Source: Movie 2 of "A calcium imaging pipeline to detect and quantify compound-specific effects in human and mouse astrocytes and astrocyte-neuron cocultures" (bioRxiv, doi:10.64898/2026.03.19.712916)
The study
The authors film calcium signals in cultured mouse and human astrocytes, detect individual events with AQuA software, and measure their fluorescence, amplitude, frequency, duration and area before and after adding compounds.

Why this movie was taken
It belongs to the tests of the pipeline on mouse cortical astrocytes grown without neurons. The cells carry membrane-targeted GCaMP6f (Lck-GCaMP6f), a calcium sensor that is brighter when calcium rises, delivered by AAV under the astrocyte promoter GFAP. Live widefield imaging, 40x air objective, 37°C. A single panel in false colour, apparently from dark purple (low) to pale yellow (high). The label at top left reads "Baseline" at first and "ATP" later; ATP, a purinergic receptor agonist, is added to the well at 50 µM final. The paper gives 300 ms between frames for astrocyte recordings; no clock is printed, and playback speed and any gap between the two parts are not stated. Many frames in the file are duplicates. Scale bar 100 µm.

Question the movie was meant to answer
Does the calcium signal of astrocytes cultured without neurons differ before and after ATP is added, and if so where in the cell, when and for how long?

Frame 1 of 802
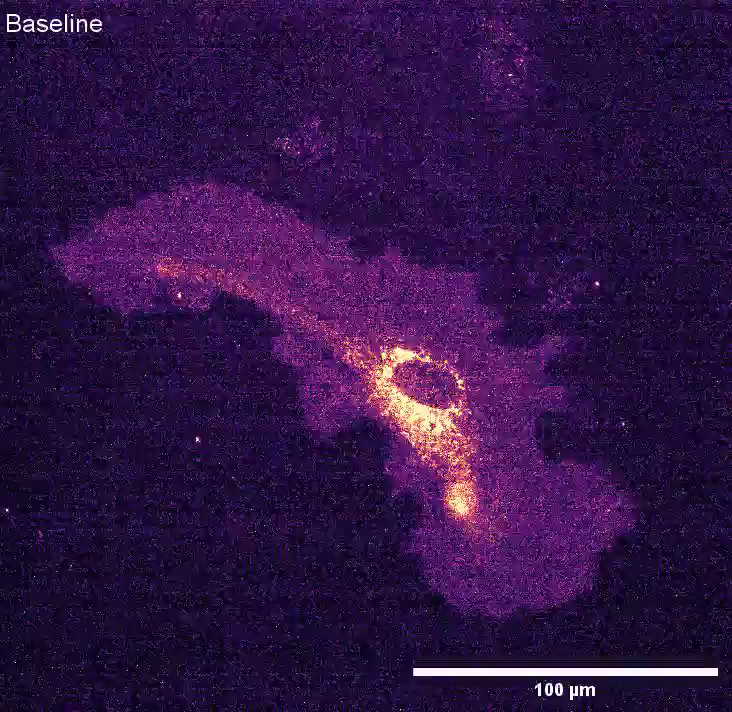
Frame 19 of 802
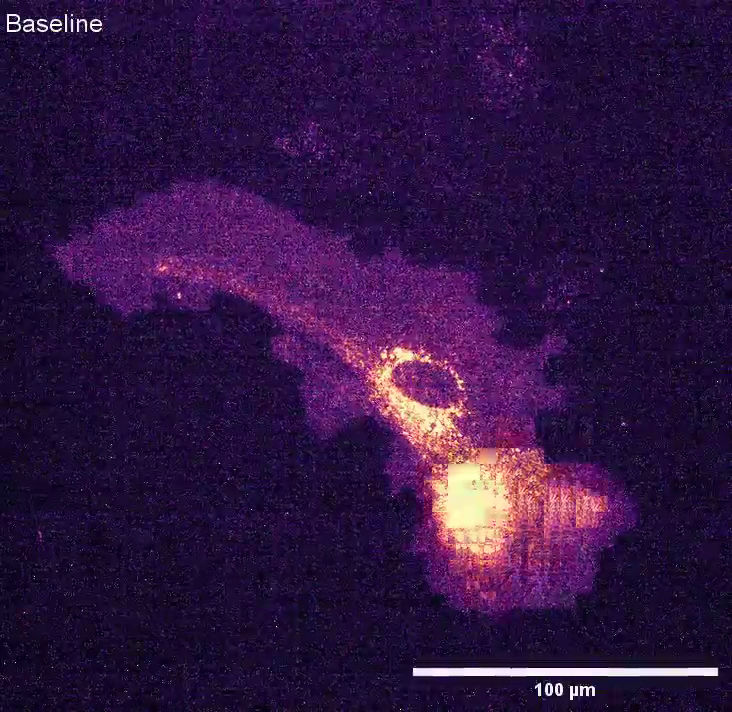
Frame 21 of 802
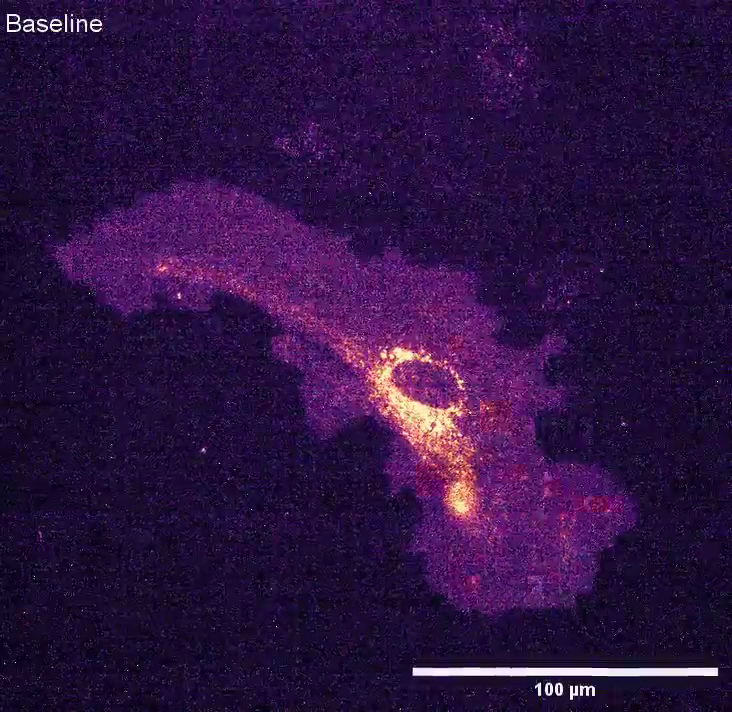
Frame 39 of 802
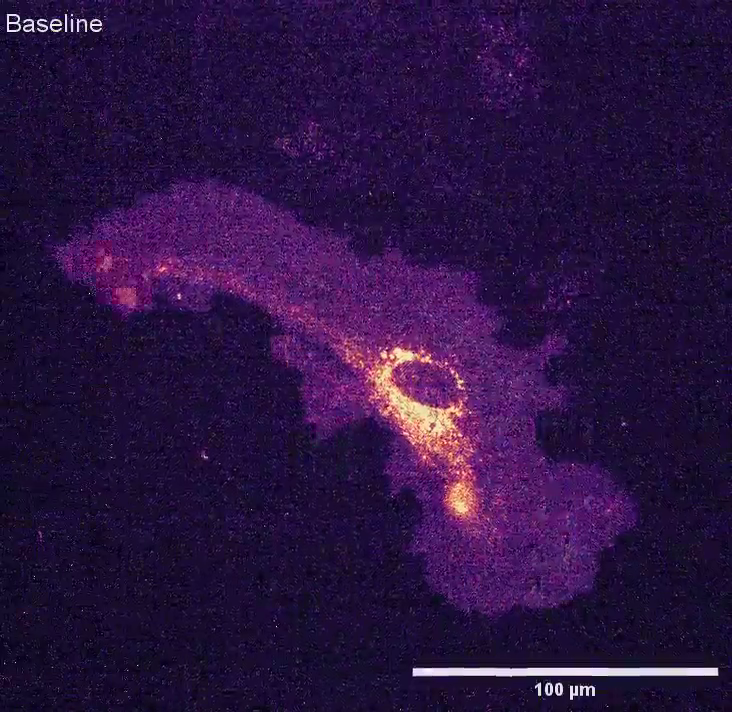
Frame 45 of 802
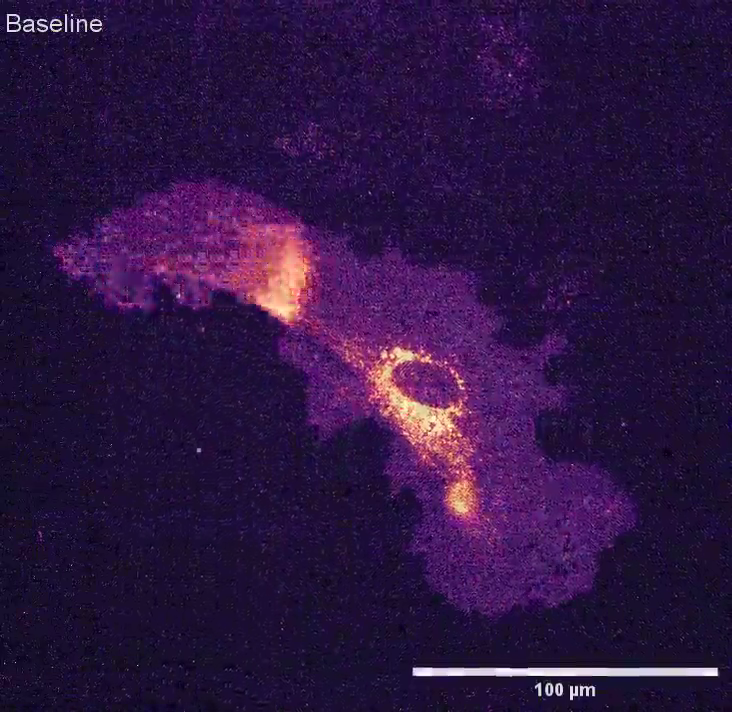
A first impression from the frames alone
Baseline events fall into clusters about 60-75 file frames apart, which suggests a loose shared rhythm. Seen: tip rises start near frames 39, 137, 199, 273 and 347. Strong events in the opposite lamella come near 19, 149, 221, 289 and 359. In the last four clusters they follow the tip start by roughly 10-20 frames; in the first cluster the order is reversed. A flank-only event at 69 falls in the long interval between tip events, as if one cycle recruited a single territory. Contact frames between clusters (92, 115, 183, 252, 389) look quiet. Inference: the separate sites may share a slow drive, such as cell-wide IP3 oscillation, ER refilling or autocrine ATP, with the outcome of each beat set locally. The earlier notes called the pauses ordinary and did not test for regularity. Few cycles, off-beat flank events (e.g. 325) and the uncertain time base limit confidence.

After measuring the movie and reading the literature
Resting astrocyte's separate regions fire semi-regularly, shared rhythm unproven
Before any drug, three separate parts of one cultured astrocyte each flashed with calcium roughly every 20 seconds and somewhat near one another in time, but only 5-7 flashes per part in one cell were filmed and a cell-wide shared rhythm was not demonstrated.

The tests this claim needs most could not be run: the raw stack, other isolated neuron-free astrocytes, longer baselines and drugs that separate IP3, store and ATP mechanisms. The direct test for one common period came out against it (p = 0.12). What follows is one cell and 17 onsets.

Before ATP, three territories of this astrocyte flash in turn. The tip starts at 39, 137, 199, 273 and 347, the opposite lamella at 17, 141, 221, 293 and 357, and the flank at 7, 69, 143, 211, 267, 323 and 353. Eight of 14 intervals fall within the stated 60-75 frames, about 18-22 s by an inferred time base. The flank has its own train, so its events at 69 and 323 are ordinary beats. The tip does not lead as a rule: in two of the last four clusters another site starts first.

The trains are more regular than random firing. A 30-frame pause after each event does not quite account for this (P = 0.02); a 40-frame pause does (P = 0.12), yet the flank once fired after 30 frames. A graded recovery would fit, and published unstimulated astrocytes show random starts followed by about 20 s of recovery (PMC2917103). I did not fit such a model.

Evidence that the sites share a beat is mixed. Pooled onsets lie closer together than shuffled trains (p = 0.032; 12 of 12 thresholds below 0.05). Circular shift gives 0.057, jitter 0.08, none of three pairs is significant alone, and quiet time is at chance (p = 0.54). The same tests found a simulated shared clock in only 61-69% of cases, so a slow drive is neither shown nor excluded.

The tip's visible wave is not the trigger: it had not arrived at any of five opposite-lamella onsets. Thirteen of 17 onsets begin more than 30 um from recent activity; four begin nearer, so local triggering remains possible. IP3, store refilling and autocrine ATP are untested.

In Movie 3, a coculture, two of six assessable sites are regular and four are not. No other movie could test coupling within one cell.

The preprint text and Figs 1, 2, 3, 4 and 7 give event counts and pooled rasters; I found no interval or between-site analysis. Semi-regular spontaneous spiking is known. What remains new is small: the relative timing of three starting sites in a single cell.

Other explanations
1. Independent semi-regular sites that aligned by chance: about 25%. For: 0 of 3 pairs significant, circular shift 0.057, jitter 0.08, quiet time at chance. Against: pooled shuffle 0.032, stable over 12 of 12 thresholds.
2. Cell-wide slow drive with local outcome (the first reader's reading): about 20%. For: pooled coincidence; the last three cluster spacings look alike; regularity beyond a 30-frame dead time. Against: Rayleigh p = 0.12, no fixed leader, lags -22 to +22, the first cluster and 323 off beat, no consistent ramp of cell-median signal before 5 tip events. Low power means it is not excluded.
3. Flank triggers opposite lamella: it comes first by 4-10 frames in 3 of 5 opposite events (17, 221, 357), by 26 in one, and after it in one. May be part of the weak coupling.
4. Artefact: about 5%. Early compression is blocky and duplicates cannot be counted at every second frame, but events are local, propagate and pass a threshold of 12 against noise of 2.1; 12 of 17 onsets fall after frame 130.

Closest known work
PMC2917103 (opened) is the nearest: unstimulated cultured astrocytes whose spikes arise by random nucleation followed by a recovery of about 20 s, ranging from regular to irregular. Same: cell type, no stimulus, interval near the recovery time. Differs: one trace per cell, a frame every 3 s. Left as new: relative timing of three initiating territories in one cell.
PMC9856934 (opened): spontaneous oscillations in cultured hippocampal astrocytes, at somata and between cells; the passages read have no within-cell sites.
Skupin 2008, cited in PMC2917103: not opened.
PMC4632942 (abstract only): subdomains coordinated in variable spot-like patterns, in vivo.
PMC11089000 (abstract only): compartments described as mostly uncoordinated.

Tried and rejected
Came out against a shared rhythm: Rayleigh (p = 0.12), quiet time (p = 0.54), jitter (0.08), circular shift (0.057), each of 3 pairs, ramp before tip events. Came out against my own recovery account: 30-frame dead time, P = 0.02 with curated onsets, replacing the 0.08 in my first draft. Whole-cell autocorrelation has only small peaks near 78 and 132 frames. Tip wave as trigger of the opposite lamella: 0 of 5. Post-ATP: no clear recurrent territory-scale events after about frame 520, only small detections on a decaying plateau; not interpreted. Movie 3 sites with means of 107 and 146 rest on only 2 intervals each. Not possible here: raw stack, more isolated cells, longer baseline, apyrase, P2Y, PLC or SERCA block.

